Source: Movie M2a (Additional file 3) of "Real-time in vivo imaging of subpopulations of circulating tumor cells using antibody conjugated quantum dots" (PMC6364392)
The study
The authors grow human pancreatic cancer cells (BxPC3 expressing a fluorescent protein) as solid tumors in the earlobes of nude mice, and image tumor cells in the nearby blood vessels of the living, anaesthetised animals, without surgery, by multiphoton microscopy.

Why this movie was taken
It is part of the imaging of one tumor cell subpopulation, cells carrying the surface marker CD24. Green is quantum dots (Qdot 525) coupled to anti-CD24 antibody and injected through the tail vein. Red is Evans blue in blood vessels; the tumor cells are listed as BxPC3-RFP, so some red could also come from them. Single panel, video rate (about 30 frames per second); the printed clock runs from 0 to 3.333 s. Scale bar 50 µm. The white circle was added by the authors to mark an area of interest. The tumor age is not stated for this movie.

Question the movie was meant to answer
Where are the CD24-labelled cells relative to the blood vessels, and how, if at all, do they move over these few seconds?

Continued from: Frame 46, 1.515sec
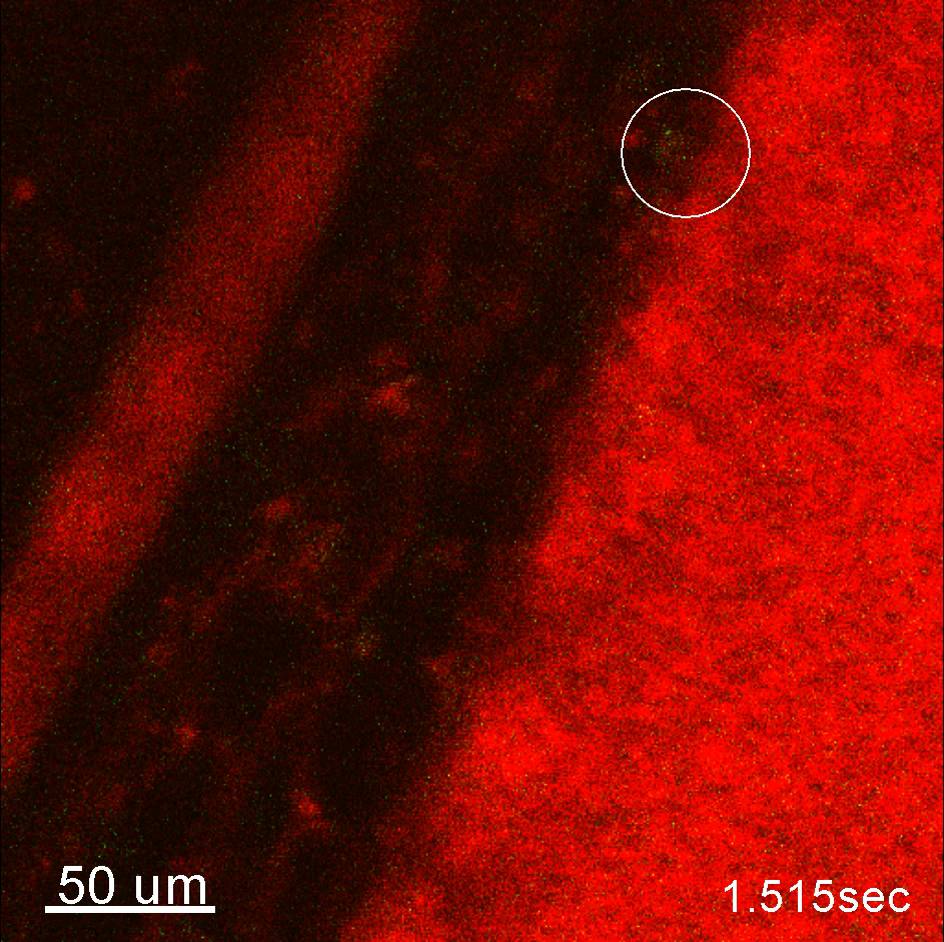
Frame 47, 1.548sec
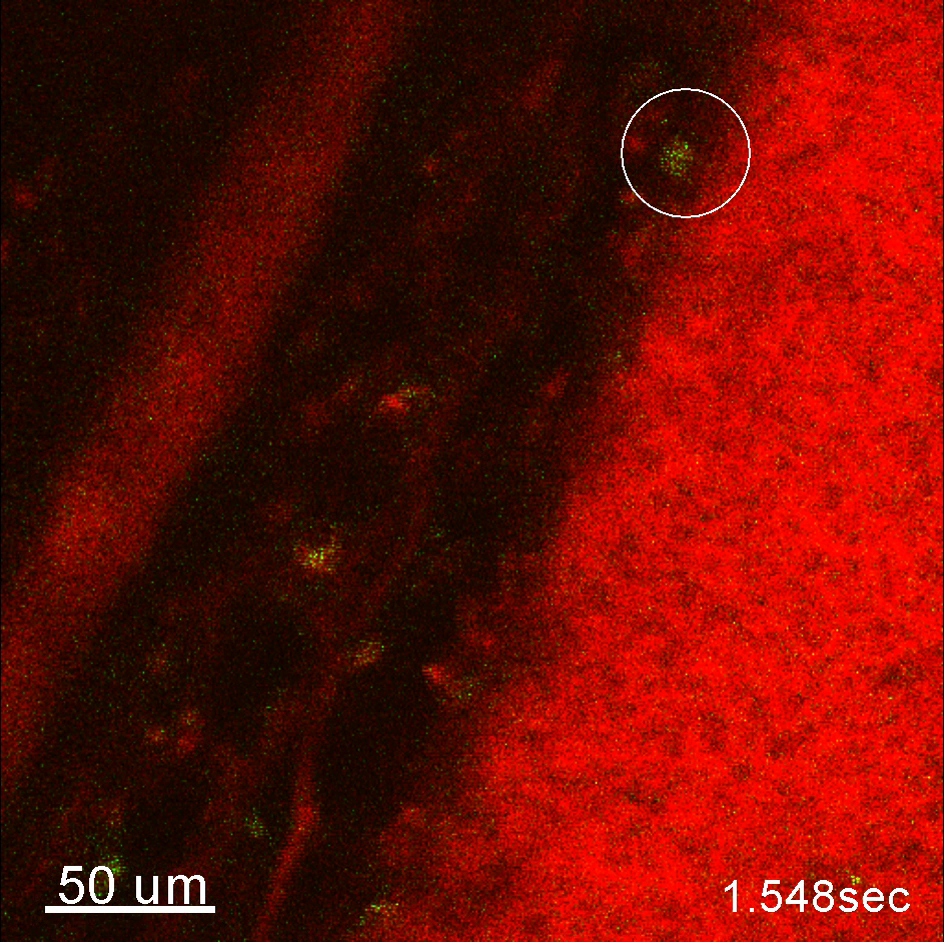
The ear tissue has swung most of the way back, returning the CD24-labelled cells and the capillary to focus together. In 33 ms the circled cell goes from a faint scatter of quantum dots to a compact patch about 10 µm across, while several labelled patches between the vessels strengthen and the capillary below its bulge reappears. Separate cells regaining label with their neighbouring capillary confirms that the earlier loss was a change of depth, not bleaching or detachment. The whole excursion lasted about 0.2 s, which suits a brief breath.

The circled cell also shifts about 4–5 µm, and labelled neighbours shift about 2–4 µm, so this is probably passive. The large lumen's edge retreats by roughly another 4–8 µm and the narrower vessel narrows and dims, as expected if the plane leaves their wider levels. A dim gap of more than 10 µm now separates the cell from the brightest blood, further favouring a position outside the lumen. Some of the fixed dark shadows seen before the jolt begin to reappear in the large vessel. They therefore belong to the same layer of near wall or tissue as the labelled cells, not to the passing blood.

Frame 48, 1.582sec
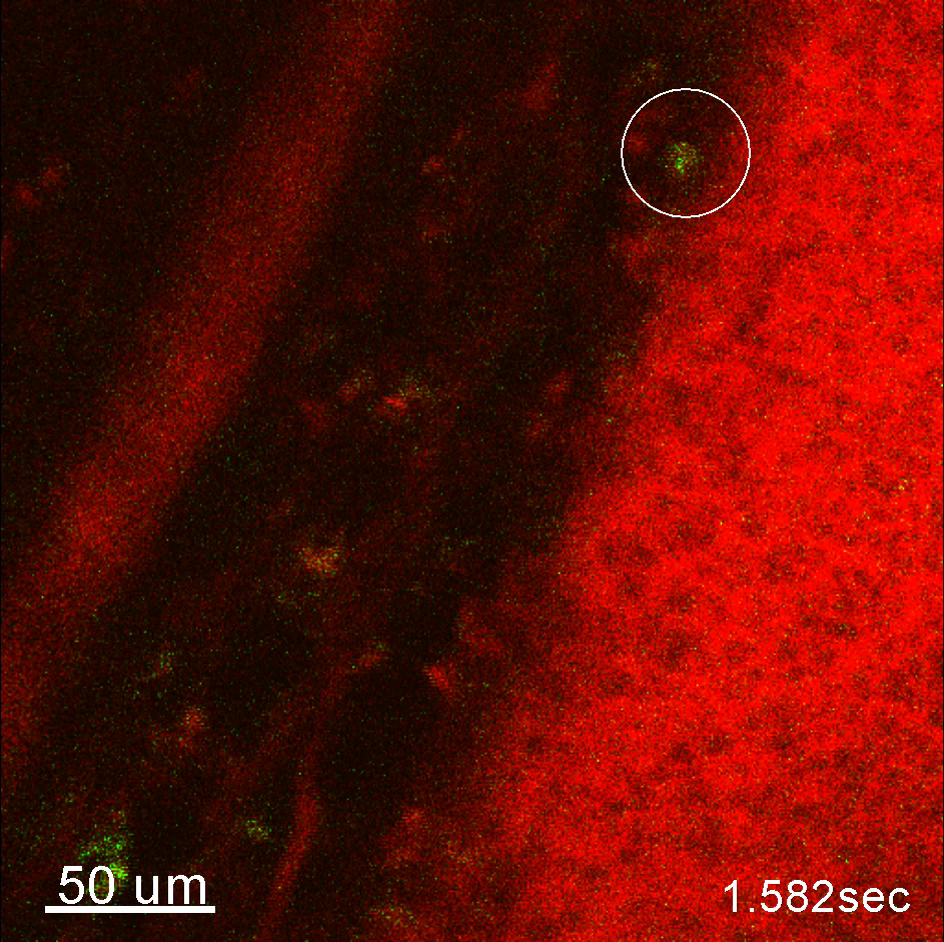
The tissue is finishing its breath-like return and slowing, and the CD24-labelled cells settle with it beside the large vessel. The circled cell shifts only about 1–2 µm, against 4–5 µm in the previous interval, and labelled neighbours between the vessels move about 1 µm in roughly the same direction. Its quantum dots gather into a brighter core and the large patch by the narrower vessel strengthens, while a patch between the vessels fades. Depth is therefore probably still changing slightly, as marker binding or loss would not act in opposite ways within 33 ms.

In the large vessel, discrete shadows about 5–8 µm across stand out again, and many lie at the same sites relative to the tissue as before the jolt. They have ridden out the excursion with the wall, so they are probably cells stuck to it or nuclei within it rather than blood cells in transit; unlabelled leukocytes or wall cells would both fit. The plane therefore probably lies close to the near wall again. Quantum-dot specks in the lumen are too few and scattered to identify a circulating CD24-labelled cell.

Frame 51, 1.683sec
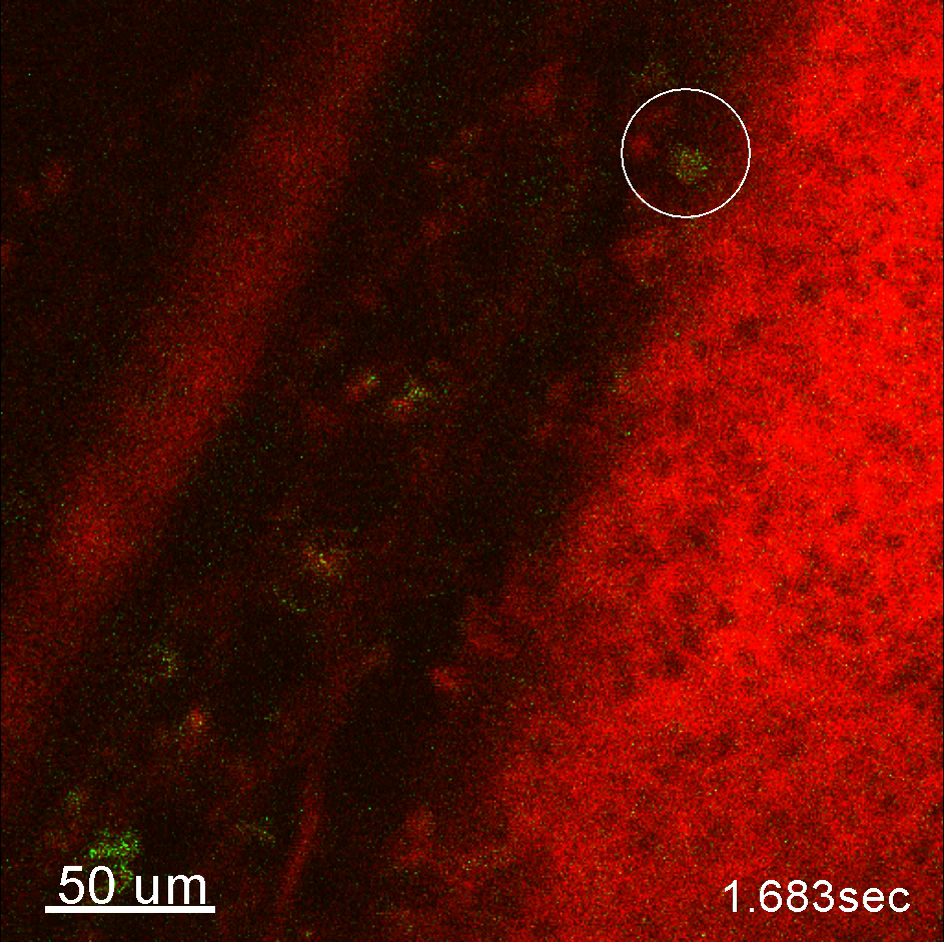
The tissue has nearly settled after the breath-like movement, and the CD24-labelled cells are settling with it beside the large vessel. The circled cell travels only about 3 µm in 0.1 s, toward the large vessel, and the patch by the narrower vessel and the spots between the vessels shift about 1–2 µm in roughly the same direction. This remains slow passive recoil; the cell's small excess is within the uncertainty of its grainy outline.

The circled cell's bright core spreads into a softer patch, while quantum-dot signal strengthens on a pair of cells between the vessels, so depth is probably still drifting slightly. The large lumen's edge stays clear of the circled cell, again favouring a position outside the blood.

In the lumen, the fixed shadows are almost as clear as before the jolt and sit in the same arrangement, while others between them change in every frame. Blood is thus probably still flowing over or under a stationary layer at the near wall. I cannot match the moving shadows between frames, and no labelled cell is recognisable among them.

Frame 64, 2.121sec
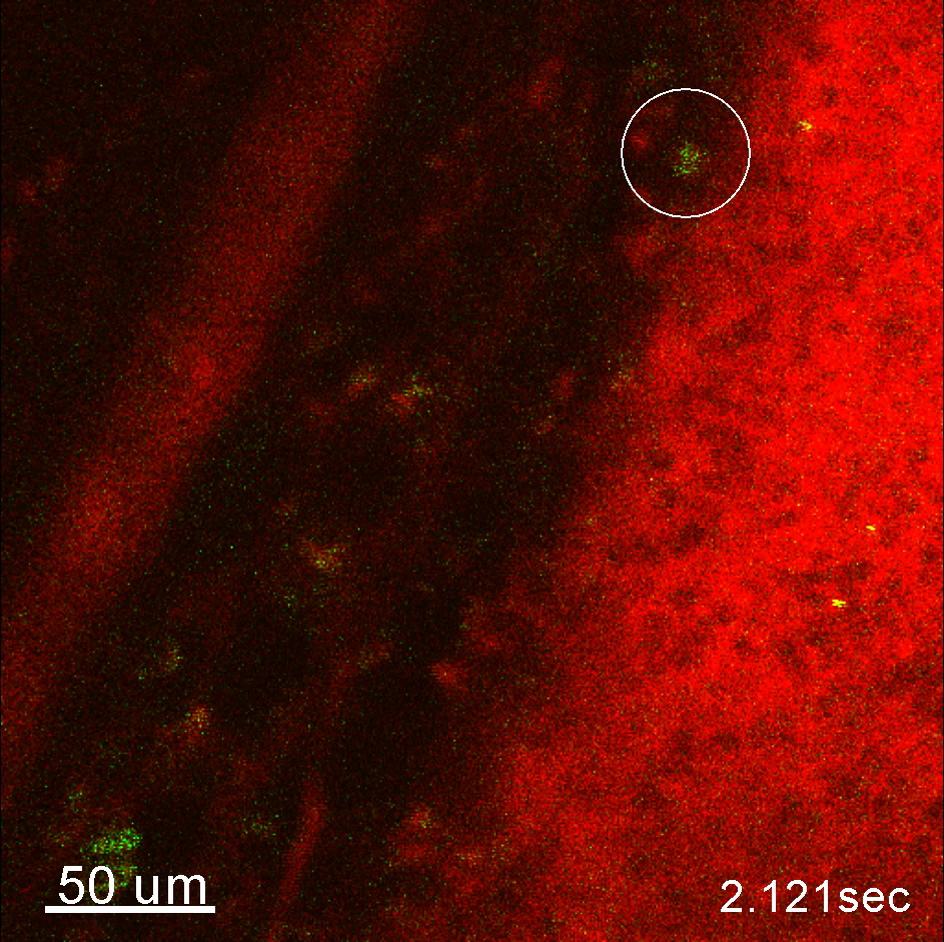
Blood in the large vessel now carries a succession of compact, intensely bright particles, and their steps show for the first time which way it flows. One particle passes at 1.717–1.784 s and another at 1.919–1.952 s, each advancing roughly 75–90 µm per frame, or a little over 2 mm/s. A third moves about 30 µm per frame from 2.053 to 2.121 s, close to 1 mm/s. All travel along the vessel toward its end nearer the large patch, so the circled cell lies upstream. Different speeds are expected if particles ride at different distances from the wall; about 1.5 mm/s was measured in a 30 µm mouse muscle venule [PMC4059650].

Their signal in the quantum-dot channel stands out far above the scattered lumen specks. Each is only about 2–4 µm across, smaller than the circled cell, so clumped quantum dots or labelled cell fragments are likelier than whole tumor cells. A cell cut at its edge by the focal plane is possible, and strong signal in both channels could also mean autofluorescent debris.

The circled cell and its labelled neighbours stay within about 1–2 µm over 0.44 s, so the breath-like recoil has ended. The circled cell does not visibly shed these particles, and most pass well away from it.

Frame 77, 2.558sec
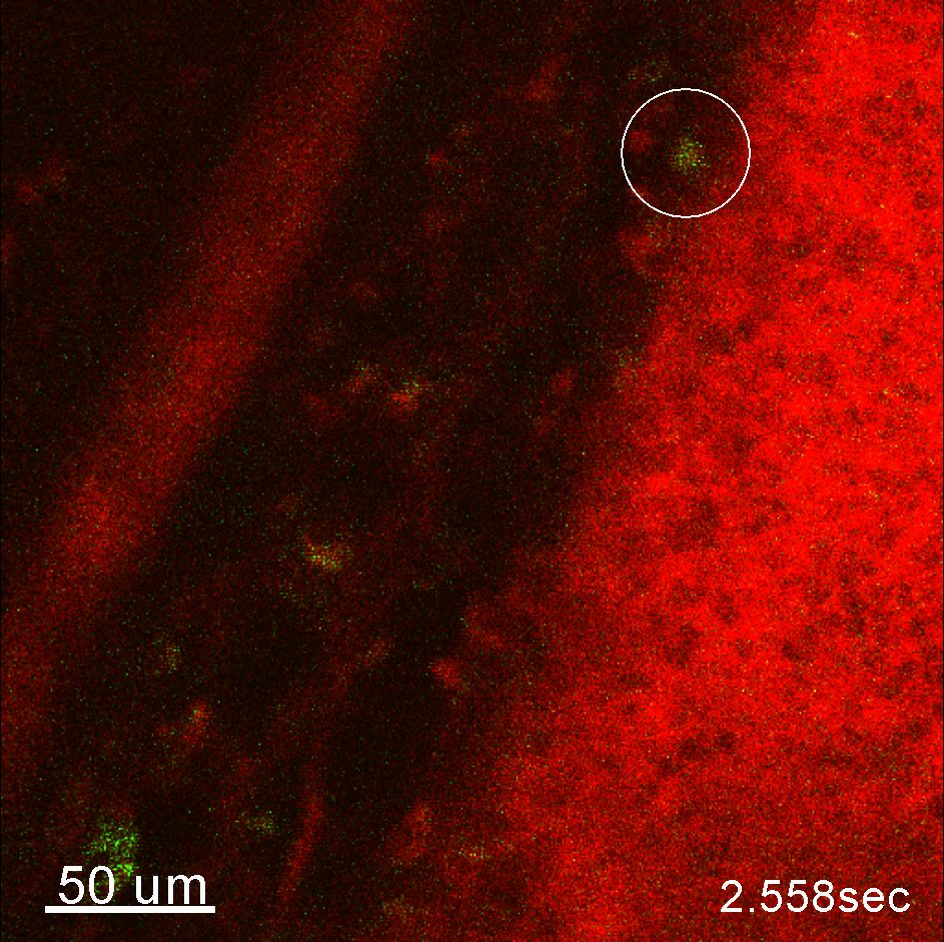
The large vessel keeps carrying small bright particles past the CD24-labelled cells, and one can be followed most of the way across the view. The particle seen moving since 2.053 s advances in four further sightings to 2.222 s, always along the vessel toward the end nearer the large patch, covering about 170 µm in all at roughly 1 mm/s. Others take longer steps the same way, about 80–90 µm between 2.222 and 2.255 s and between 2.457 and 2.491 s, so parts of the stream run faster than 2 mm/s. By 2.558 s only a faint speck is visible.

None lingers at its site, so these particles are carried rather than stuck to the wall. At 2–4 µm they remain small for whole tumor cells. The one followed keeps strong quantum-dot signal even where the local plasma is dimmer, which favours quantum-dot clumps or labelled fragments over autofluorescent debris.

Meanwhile the fixed shadows at the near wall hold their places against this flow. The circled cell moves no more than about 1 µm, and its neighbours are similarly still. No second jolt has come about 1.2 s after the first; if that was a breath, the interval is longer than this, plausible under deep anaesthesia.

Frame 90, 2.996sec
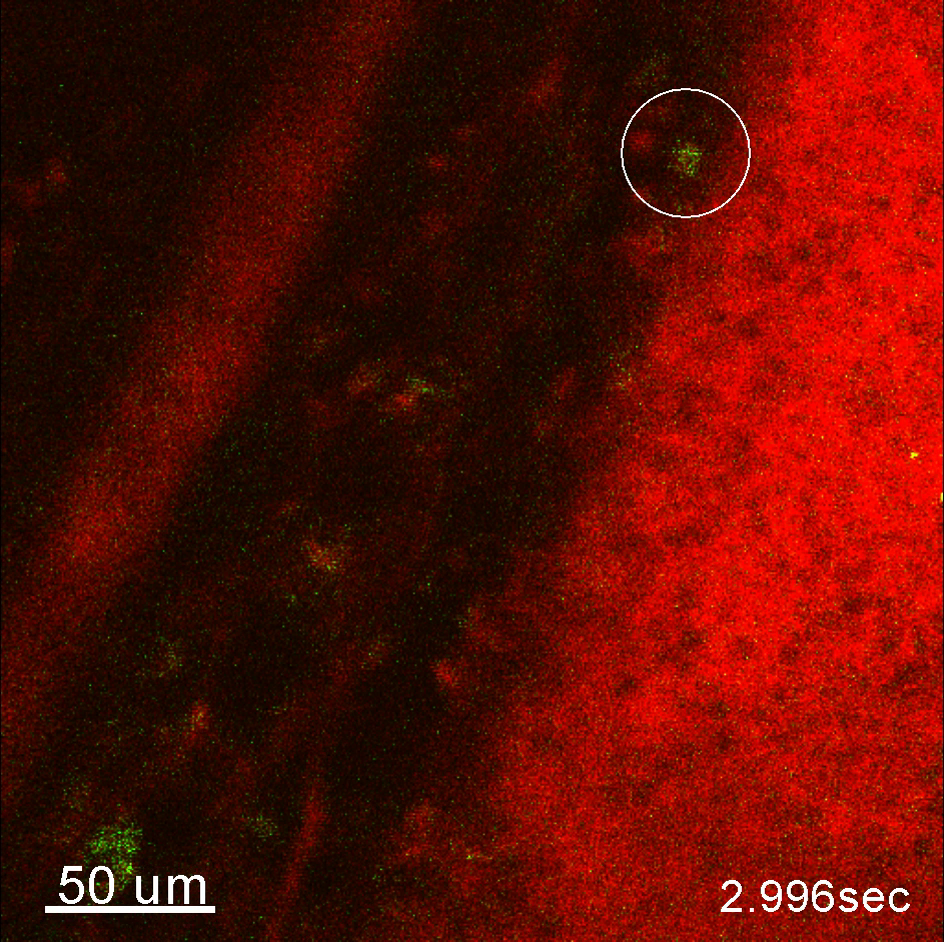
The CD24-labelled cells stay anchored beside the large vessel, while the blood in it continues to deliver small bright particles at intervals. One appears in the lumen at about 2.90 s, and at 2.996 s a compact particle about 2–3 µm across appears deep in the lumen, with part of another at the edge of view. Both sites were empty shortly before, so blood probably delivered them. Arrivals are irregular, singly or in pairs, as expected for rare objects in a well-mixed stream. Their size still suits quantum-dot clumps or labelled fragments better than whole tumor cells, and their signal in both channels leaves autofluorescent debris possible.

The circled cell moves less than about 1 µm and its neighbours are as still, with only grainy flicker in their quantum-dot signal. Nothing visibly leaves it. In the large vessel the fixed shadows keep their arrangement while others change from frame to frame, so flow continues past a stationary near wall.

The tissue has now gone about 1.6 s without a second jolt. A slow breath under deep anaesthesia remains plausible, but an isolated twitch is a stronger alternative than before.

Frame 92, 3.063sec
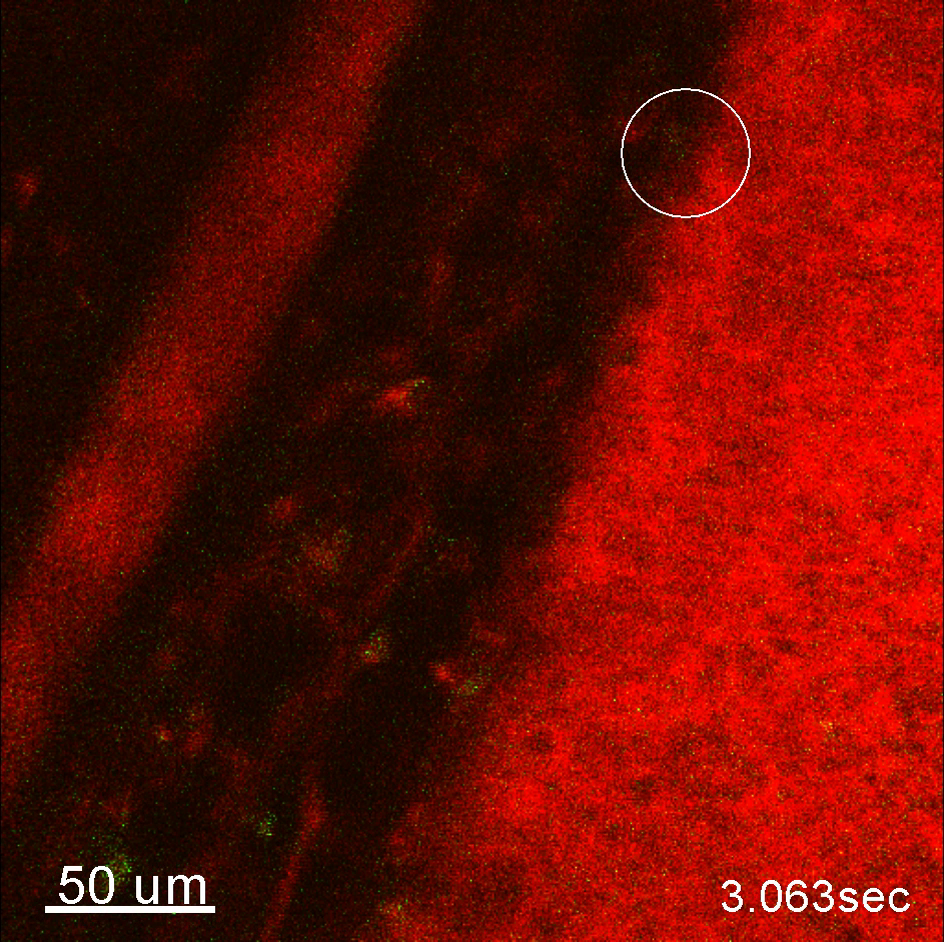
The ear tissue jolts again, and its repeat of the earlier movement makes breathing much likelier than the isolated twitch I suggested last time. It comes roughly 1.7 s after the first jolt, or about 35 breaths per minute, slow beside the 75–97 per minute reported for mice under isoflurane [PMC4858227] but plausible under deep anaesthesia. The circled CD24-labelled cell first moves about 4 µm away from the large vessel with its label nearly intact, then fades almost to background in the next 33 ms. The large patch by the narrower vessel fades too, while a fine capillary and labelled spots emerge between the vessels, the large lumen's edge advances about 5–12 µm and the narrower vessel looks wider. As before, this fits a change of depth, not release, bleaching or dilation. The fixed shadows at the near wall fade with the labelled cells.

The pair of bright particles seen at 2.996 s probably moves on through the lumen. One advances about 40 µm by 3.030 s and 35 µm more by 3.063 s, dimming as focus changes. Its probable companion advances nearly 80 µm in one frame and is not seen again. Both go toward the end nearer the large patch, at about 1 and 2 mm/s, in line with the flow seen earlier.

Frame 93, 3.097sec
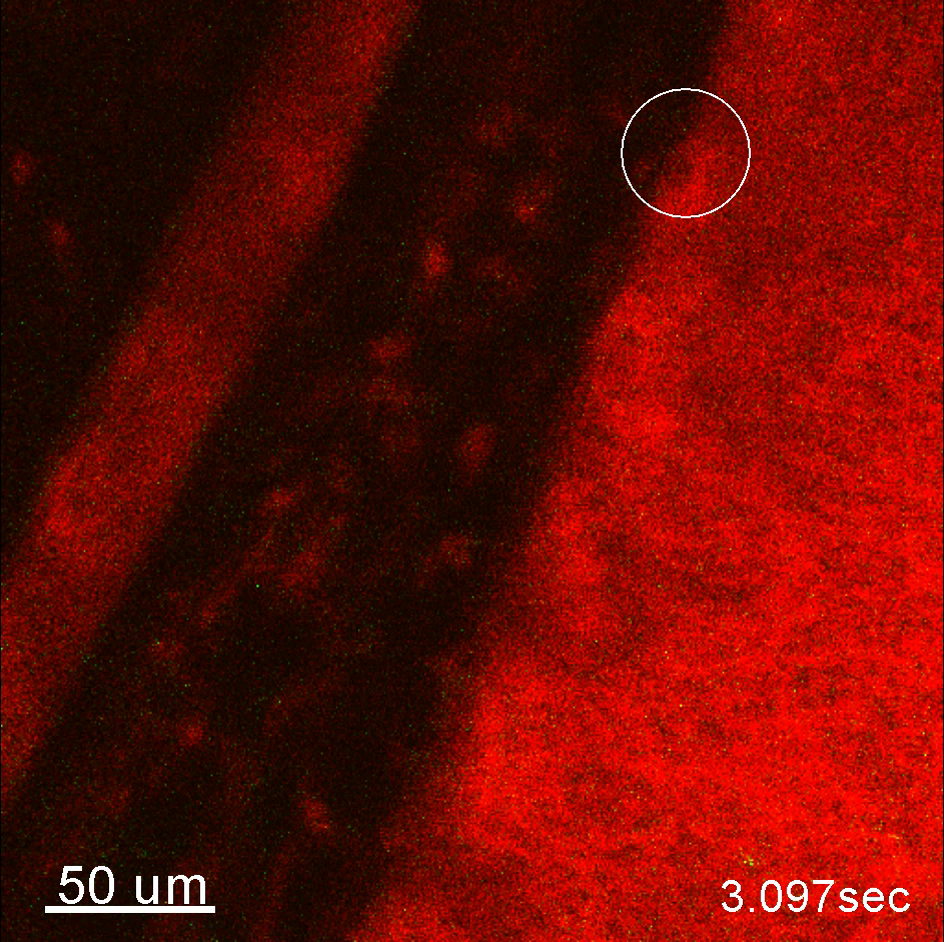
The breath-like movement carries the ear tissue further through the focal plane, replacing the level with CD24-labelled cells by one where almost none is visible. The circled cell's last trace of quantum dots disappears, along with the labelled patches between the vessels and much of the capillary below its bulge. Several spots about 6–10 µm across emerge instead, carrying Evans blue or RFP but little quantum-dot signal. They could be tumor cells without bound antibody, phagocytes holding dye, or capillaries cut across.

The same sequence occurred in the first jolt, so the tissue probably revisits the same layers with each breath. The large lumen's edge advances about 2–10 µm and now covers part of the circle, but the circle does not move with the tissue, so this does not show the cell entering the blood. The narrower vessel shifts a few µm and measures about 35 µm, against 27 µm at rest, as in the first jolt.

A quantum-dot-bright particle about 3 µm across lies in the lumen some 45 µm beyond the dim one of the previous frame, on the same line, so it is probably the same particle still carried by blood. The channel thus still detects label at this level. The fixed shadows are lost and only a finer texture remains, as expected deeper in the lumen.

